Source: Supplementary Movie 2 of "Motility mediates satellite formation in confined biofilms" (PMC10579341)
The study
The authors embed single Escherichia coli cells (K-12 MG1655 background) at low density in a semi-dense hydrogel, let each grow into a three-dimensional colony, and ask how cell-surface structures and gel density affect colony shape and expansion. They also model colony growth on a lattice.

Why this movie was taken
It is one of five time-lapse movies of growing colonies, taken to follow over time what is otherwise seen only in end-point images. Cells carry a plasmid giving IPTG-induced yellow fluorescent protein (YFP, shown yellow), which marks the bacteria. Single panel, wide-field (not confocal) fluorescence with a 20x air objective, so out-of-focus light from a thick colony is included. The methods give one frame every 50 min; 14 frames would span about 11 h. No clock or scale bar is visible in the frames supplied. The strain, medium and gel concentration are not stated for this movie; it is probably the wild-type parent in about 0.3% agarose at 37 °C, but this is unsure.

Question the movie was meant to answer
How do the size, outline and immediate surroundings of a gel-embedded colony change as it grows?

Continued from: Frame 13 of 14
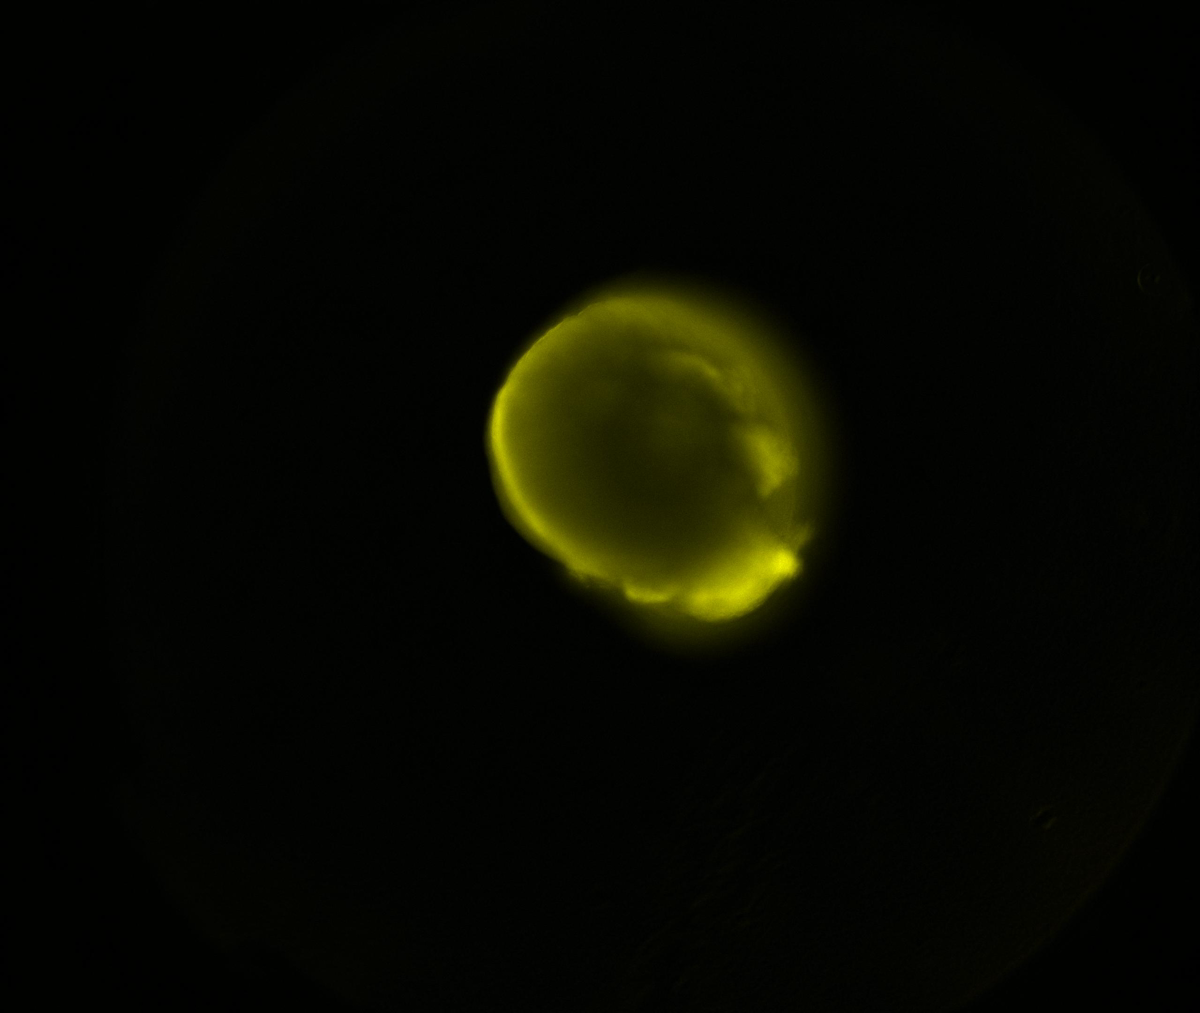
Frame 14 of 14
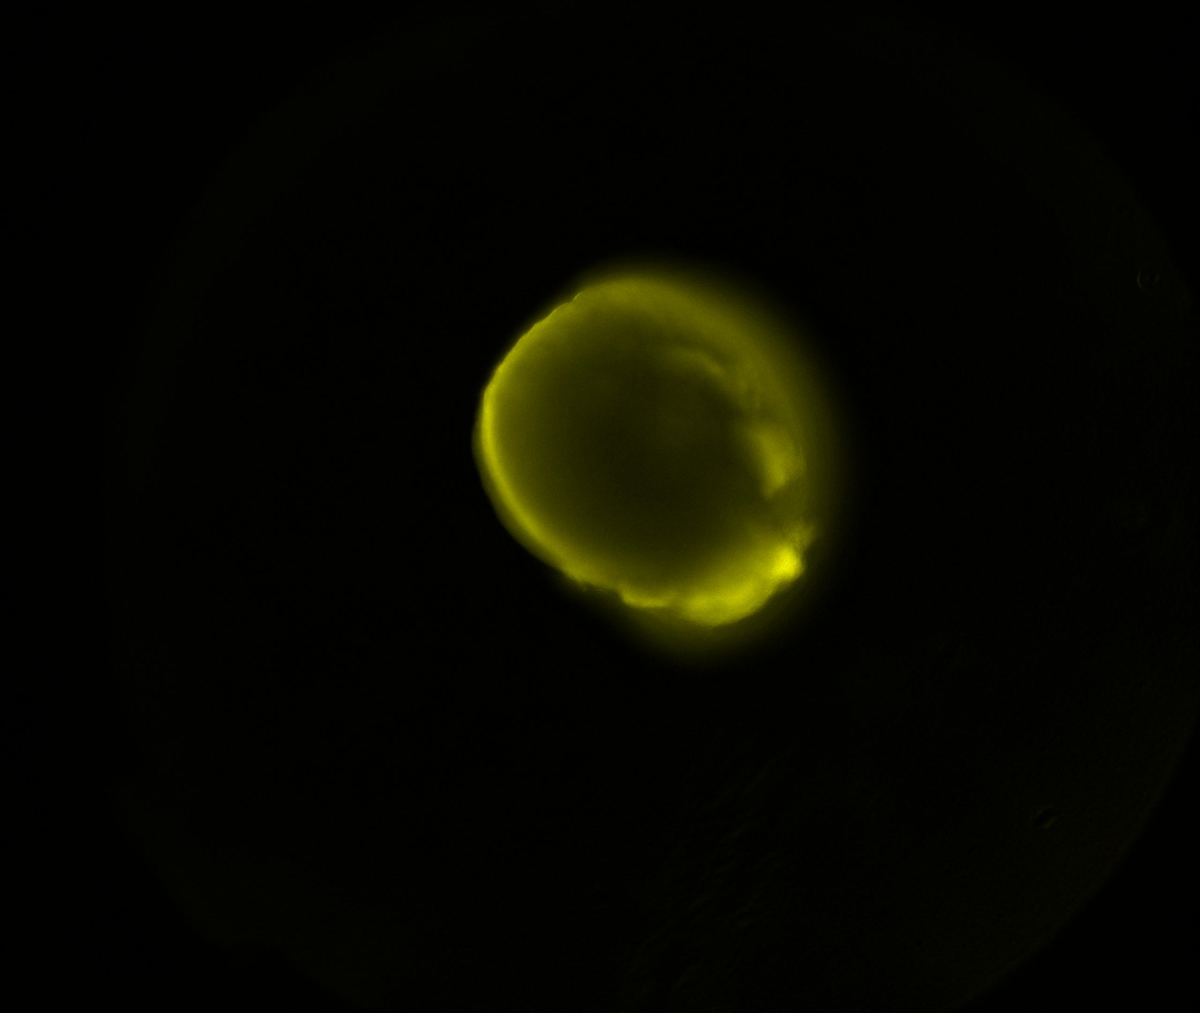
The colony's cells are still pushing the gel outward as one body, with no sign of stalling. Diameter rises about 1.06-fold in this single 50-min interval, or roughly 1.2-fold in volume if depth kept pace, which continues the near-constant front advance seen earlier. The advance is uneven: the flank where the first shoulder arose gains most, followed by the smooth side opposite the knob, while the knob, the neighbouring cluster and the shallow notch near it move only about a third as far as the fastest flank. The gel there may resist more, or cells at other depths may be taking the nutrients, since the soft margin still extends past them.

The older bright patches inside this margin fade slightly, probably as new cells bury them, though a focus shift could do the same. The middle remains dim, its cause unresolved.

No detached YFP-bright group is visible. Over the movie, the early lobes and nearby outposts were largely absorbed into a rounded colony, so any local escape or gel cracking roughened its surface without visibly dispersing the population.

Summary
An *E. coli* colony grows in gel by turning diffusing nutrients into new cells, whose pressure displaces the polymer mesh. At the start it is compact and slightly angular. By frame 5 (about 3.3 h, assuming 50 min per frame), it is about twice as wide, with a lobed edge, a YFP-dim middle and a small neighbouring body. By frame 9 (about 6.7 h), that body is a bright cluster fused with the front, and a row of tiny bodies lies beyond it. By frame 11 (about 8.3 h), the row has joined too, and by frame 14 (about 10.8 h) the lobes are largely smoothed.

Overall diameter rises about fivefold, roughly 130-fold in volume if depth kept pace. That is about seven doublings, averaging some 90 min each, but not evenly: about 50 min at first and longer later. The front advances at a near-constant rate from the first frames, slightly faster after frame 7, when blur widens the edge. This fits growth concentrated in well-supplied outer cells, but division was not measured. In agar-surface *E. coli* colonies, steady spreading was attributed to mechanics rather than nutrient gradients [PMC12106844].

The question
The movie answers this partly. Size is clear: the colony enlarges throughout (frames 1 to 14) without stalling. Outline is fairly clear in projection: rounded at first, lobed by frame 5, then smoother from frame 9 to 14 as growth fills the notches, with a knob and shallow notch remaining. Surroundings are only partly resolved: small bodies appear beside one flank (frames 5 and 9) and later merge with the colony (by frames 7 and 11), with no lasting detached group. Wide-field blur cannot show whether they were separate, and single escaped cells could be too dim to see. One colony of uncertain strain and gel density cannot reveal what sets its shape.

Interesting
First, both outposts arise along the same flank and thicken while advancing more slowly than the colony. Cells may repeatedly enter one gel crack, then multiply there. Three of the study's four other movies, whose strains and gels are not stated here, also show a small body beside a flank that later joins the colony. I am moderately confident of the local pattern, less of the mechanism. Confocal imaging with fluorescent beads in the gel, comparing parent and non-flagellated cells, would separate cracking from swimming.

Second, YFP is dimmer in the middle than at the rim from frame 3, falling to about a third of rim level. The other four colonies, though similar in final size, keep a middle nearly as bright as their brightest depth, so size alone does not explain it. Oxygen shortage, acid quenching, light loss, focus or hollowing could. GFP in *E. coli* biofilms fails to become fluorescent when oxygen falls too low [PMC6037777]. The contrast within frames is secure; its cause is not. Display scaling appears to change between frames, so brightening or dimming over time cannot be trusted. Sectioning colonies, with oxygen and pH sensors and an oxygen-independent reporter, would distinguish these.

Third, expansion is lopsided. From frame 9 to 11 the side of the first shoulder and its adjoining flank advances about three times as far as the margin with the low bumps, and in the last interval the front near the knob moves about a third as far as the fastest flank. Stiffer gel or local nutrient depletion might hold it back. I am unsure, since blurred cells extend past it. Bead displacement and a growth-rate reporter, imaged in three dimensions, would test both.

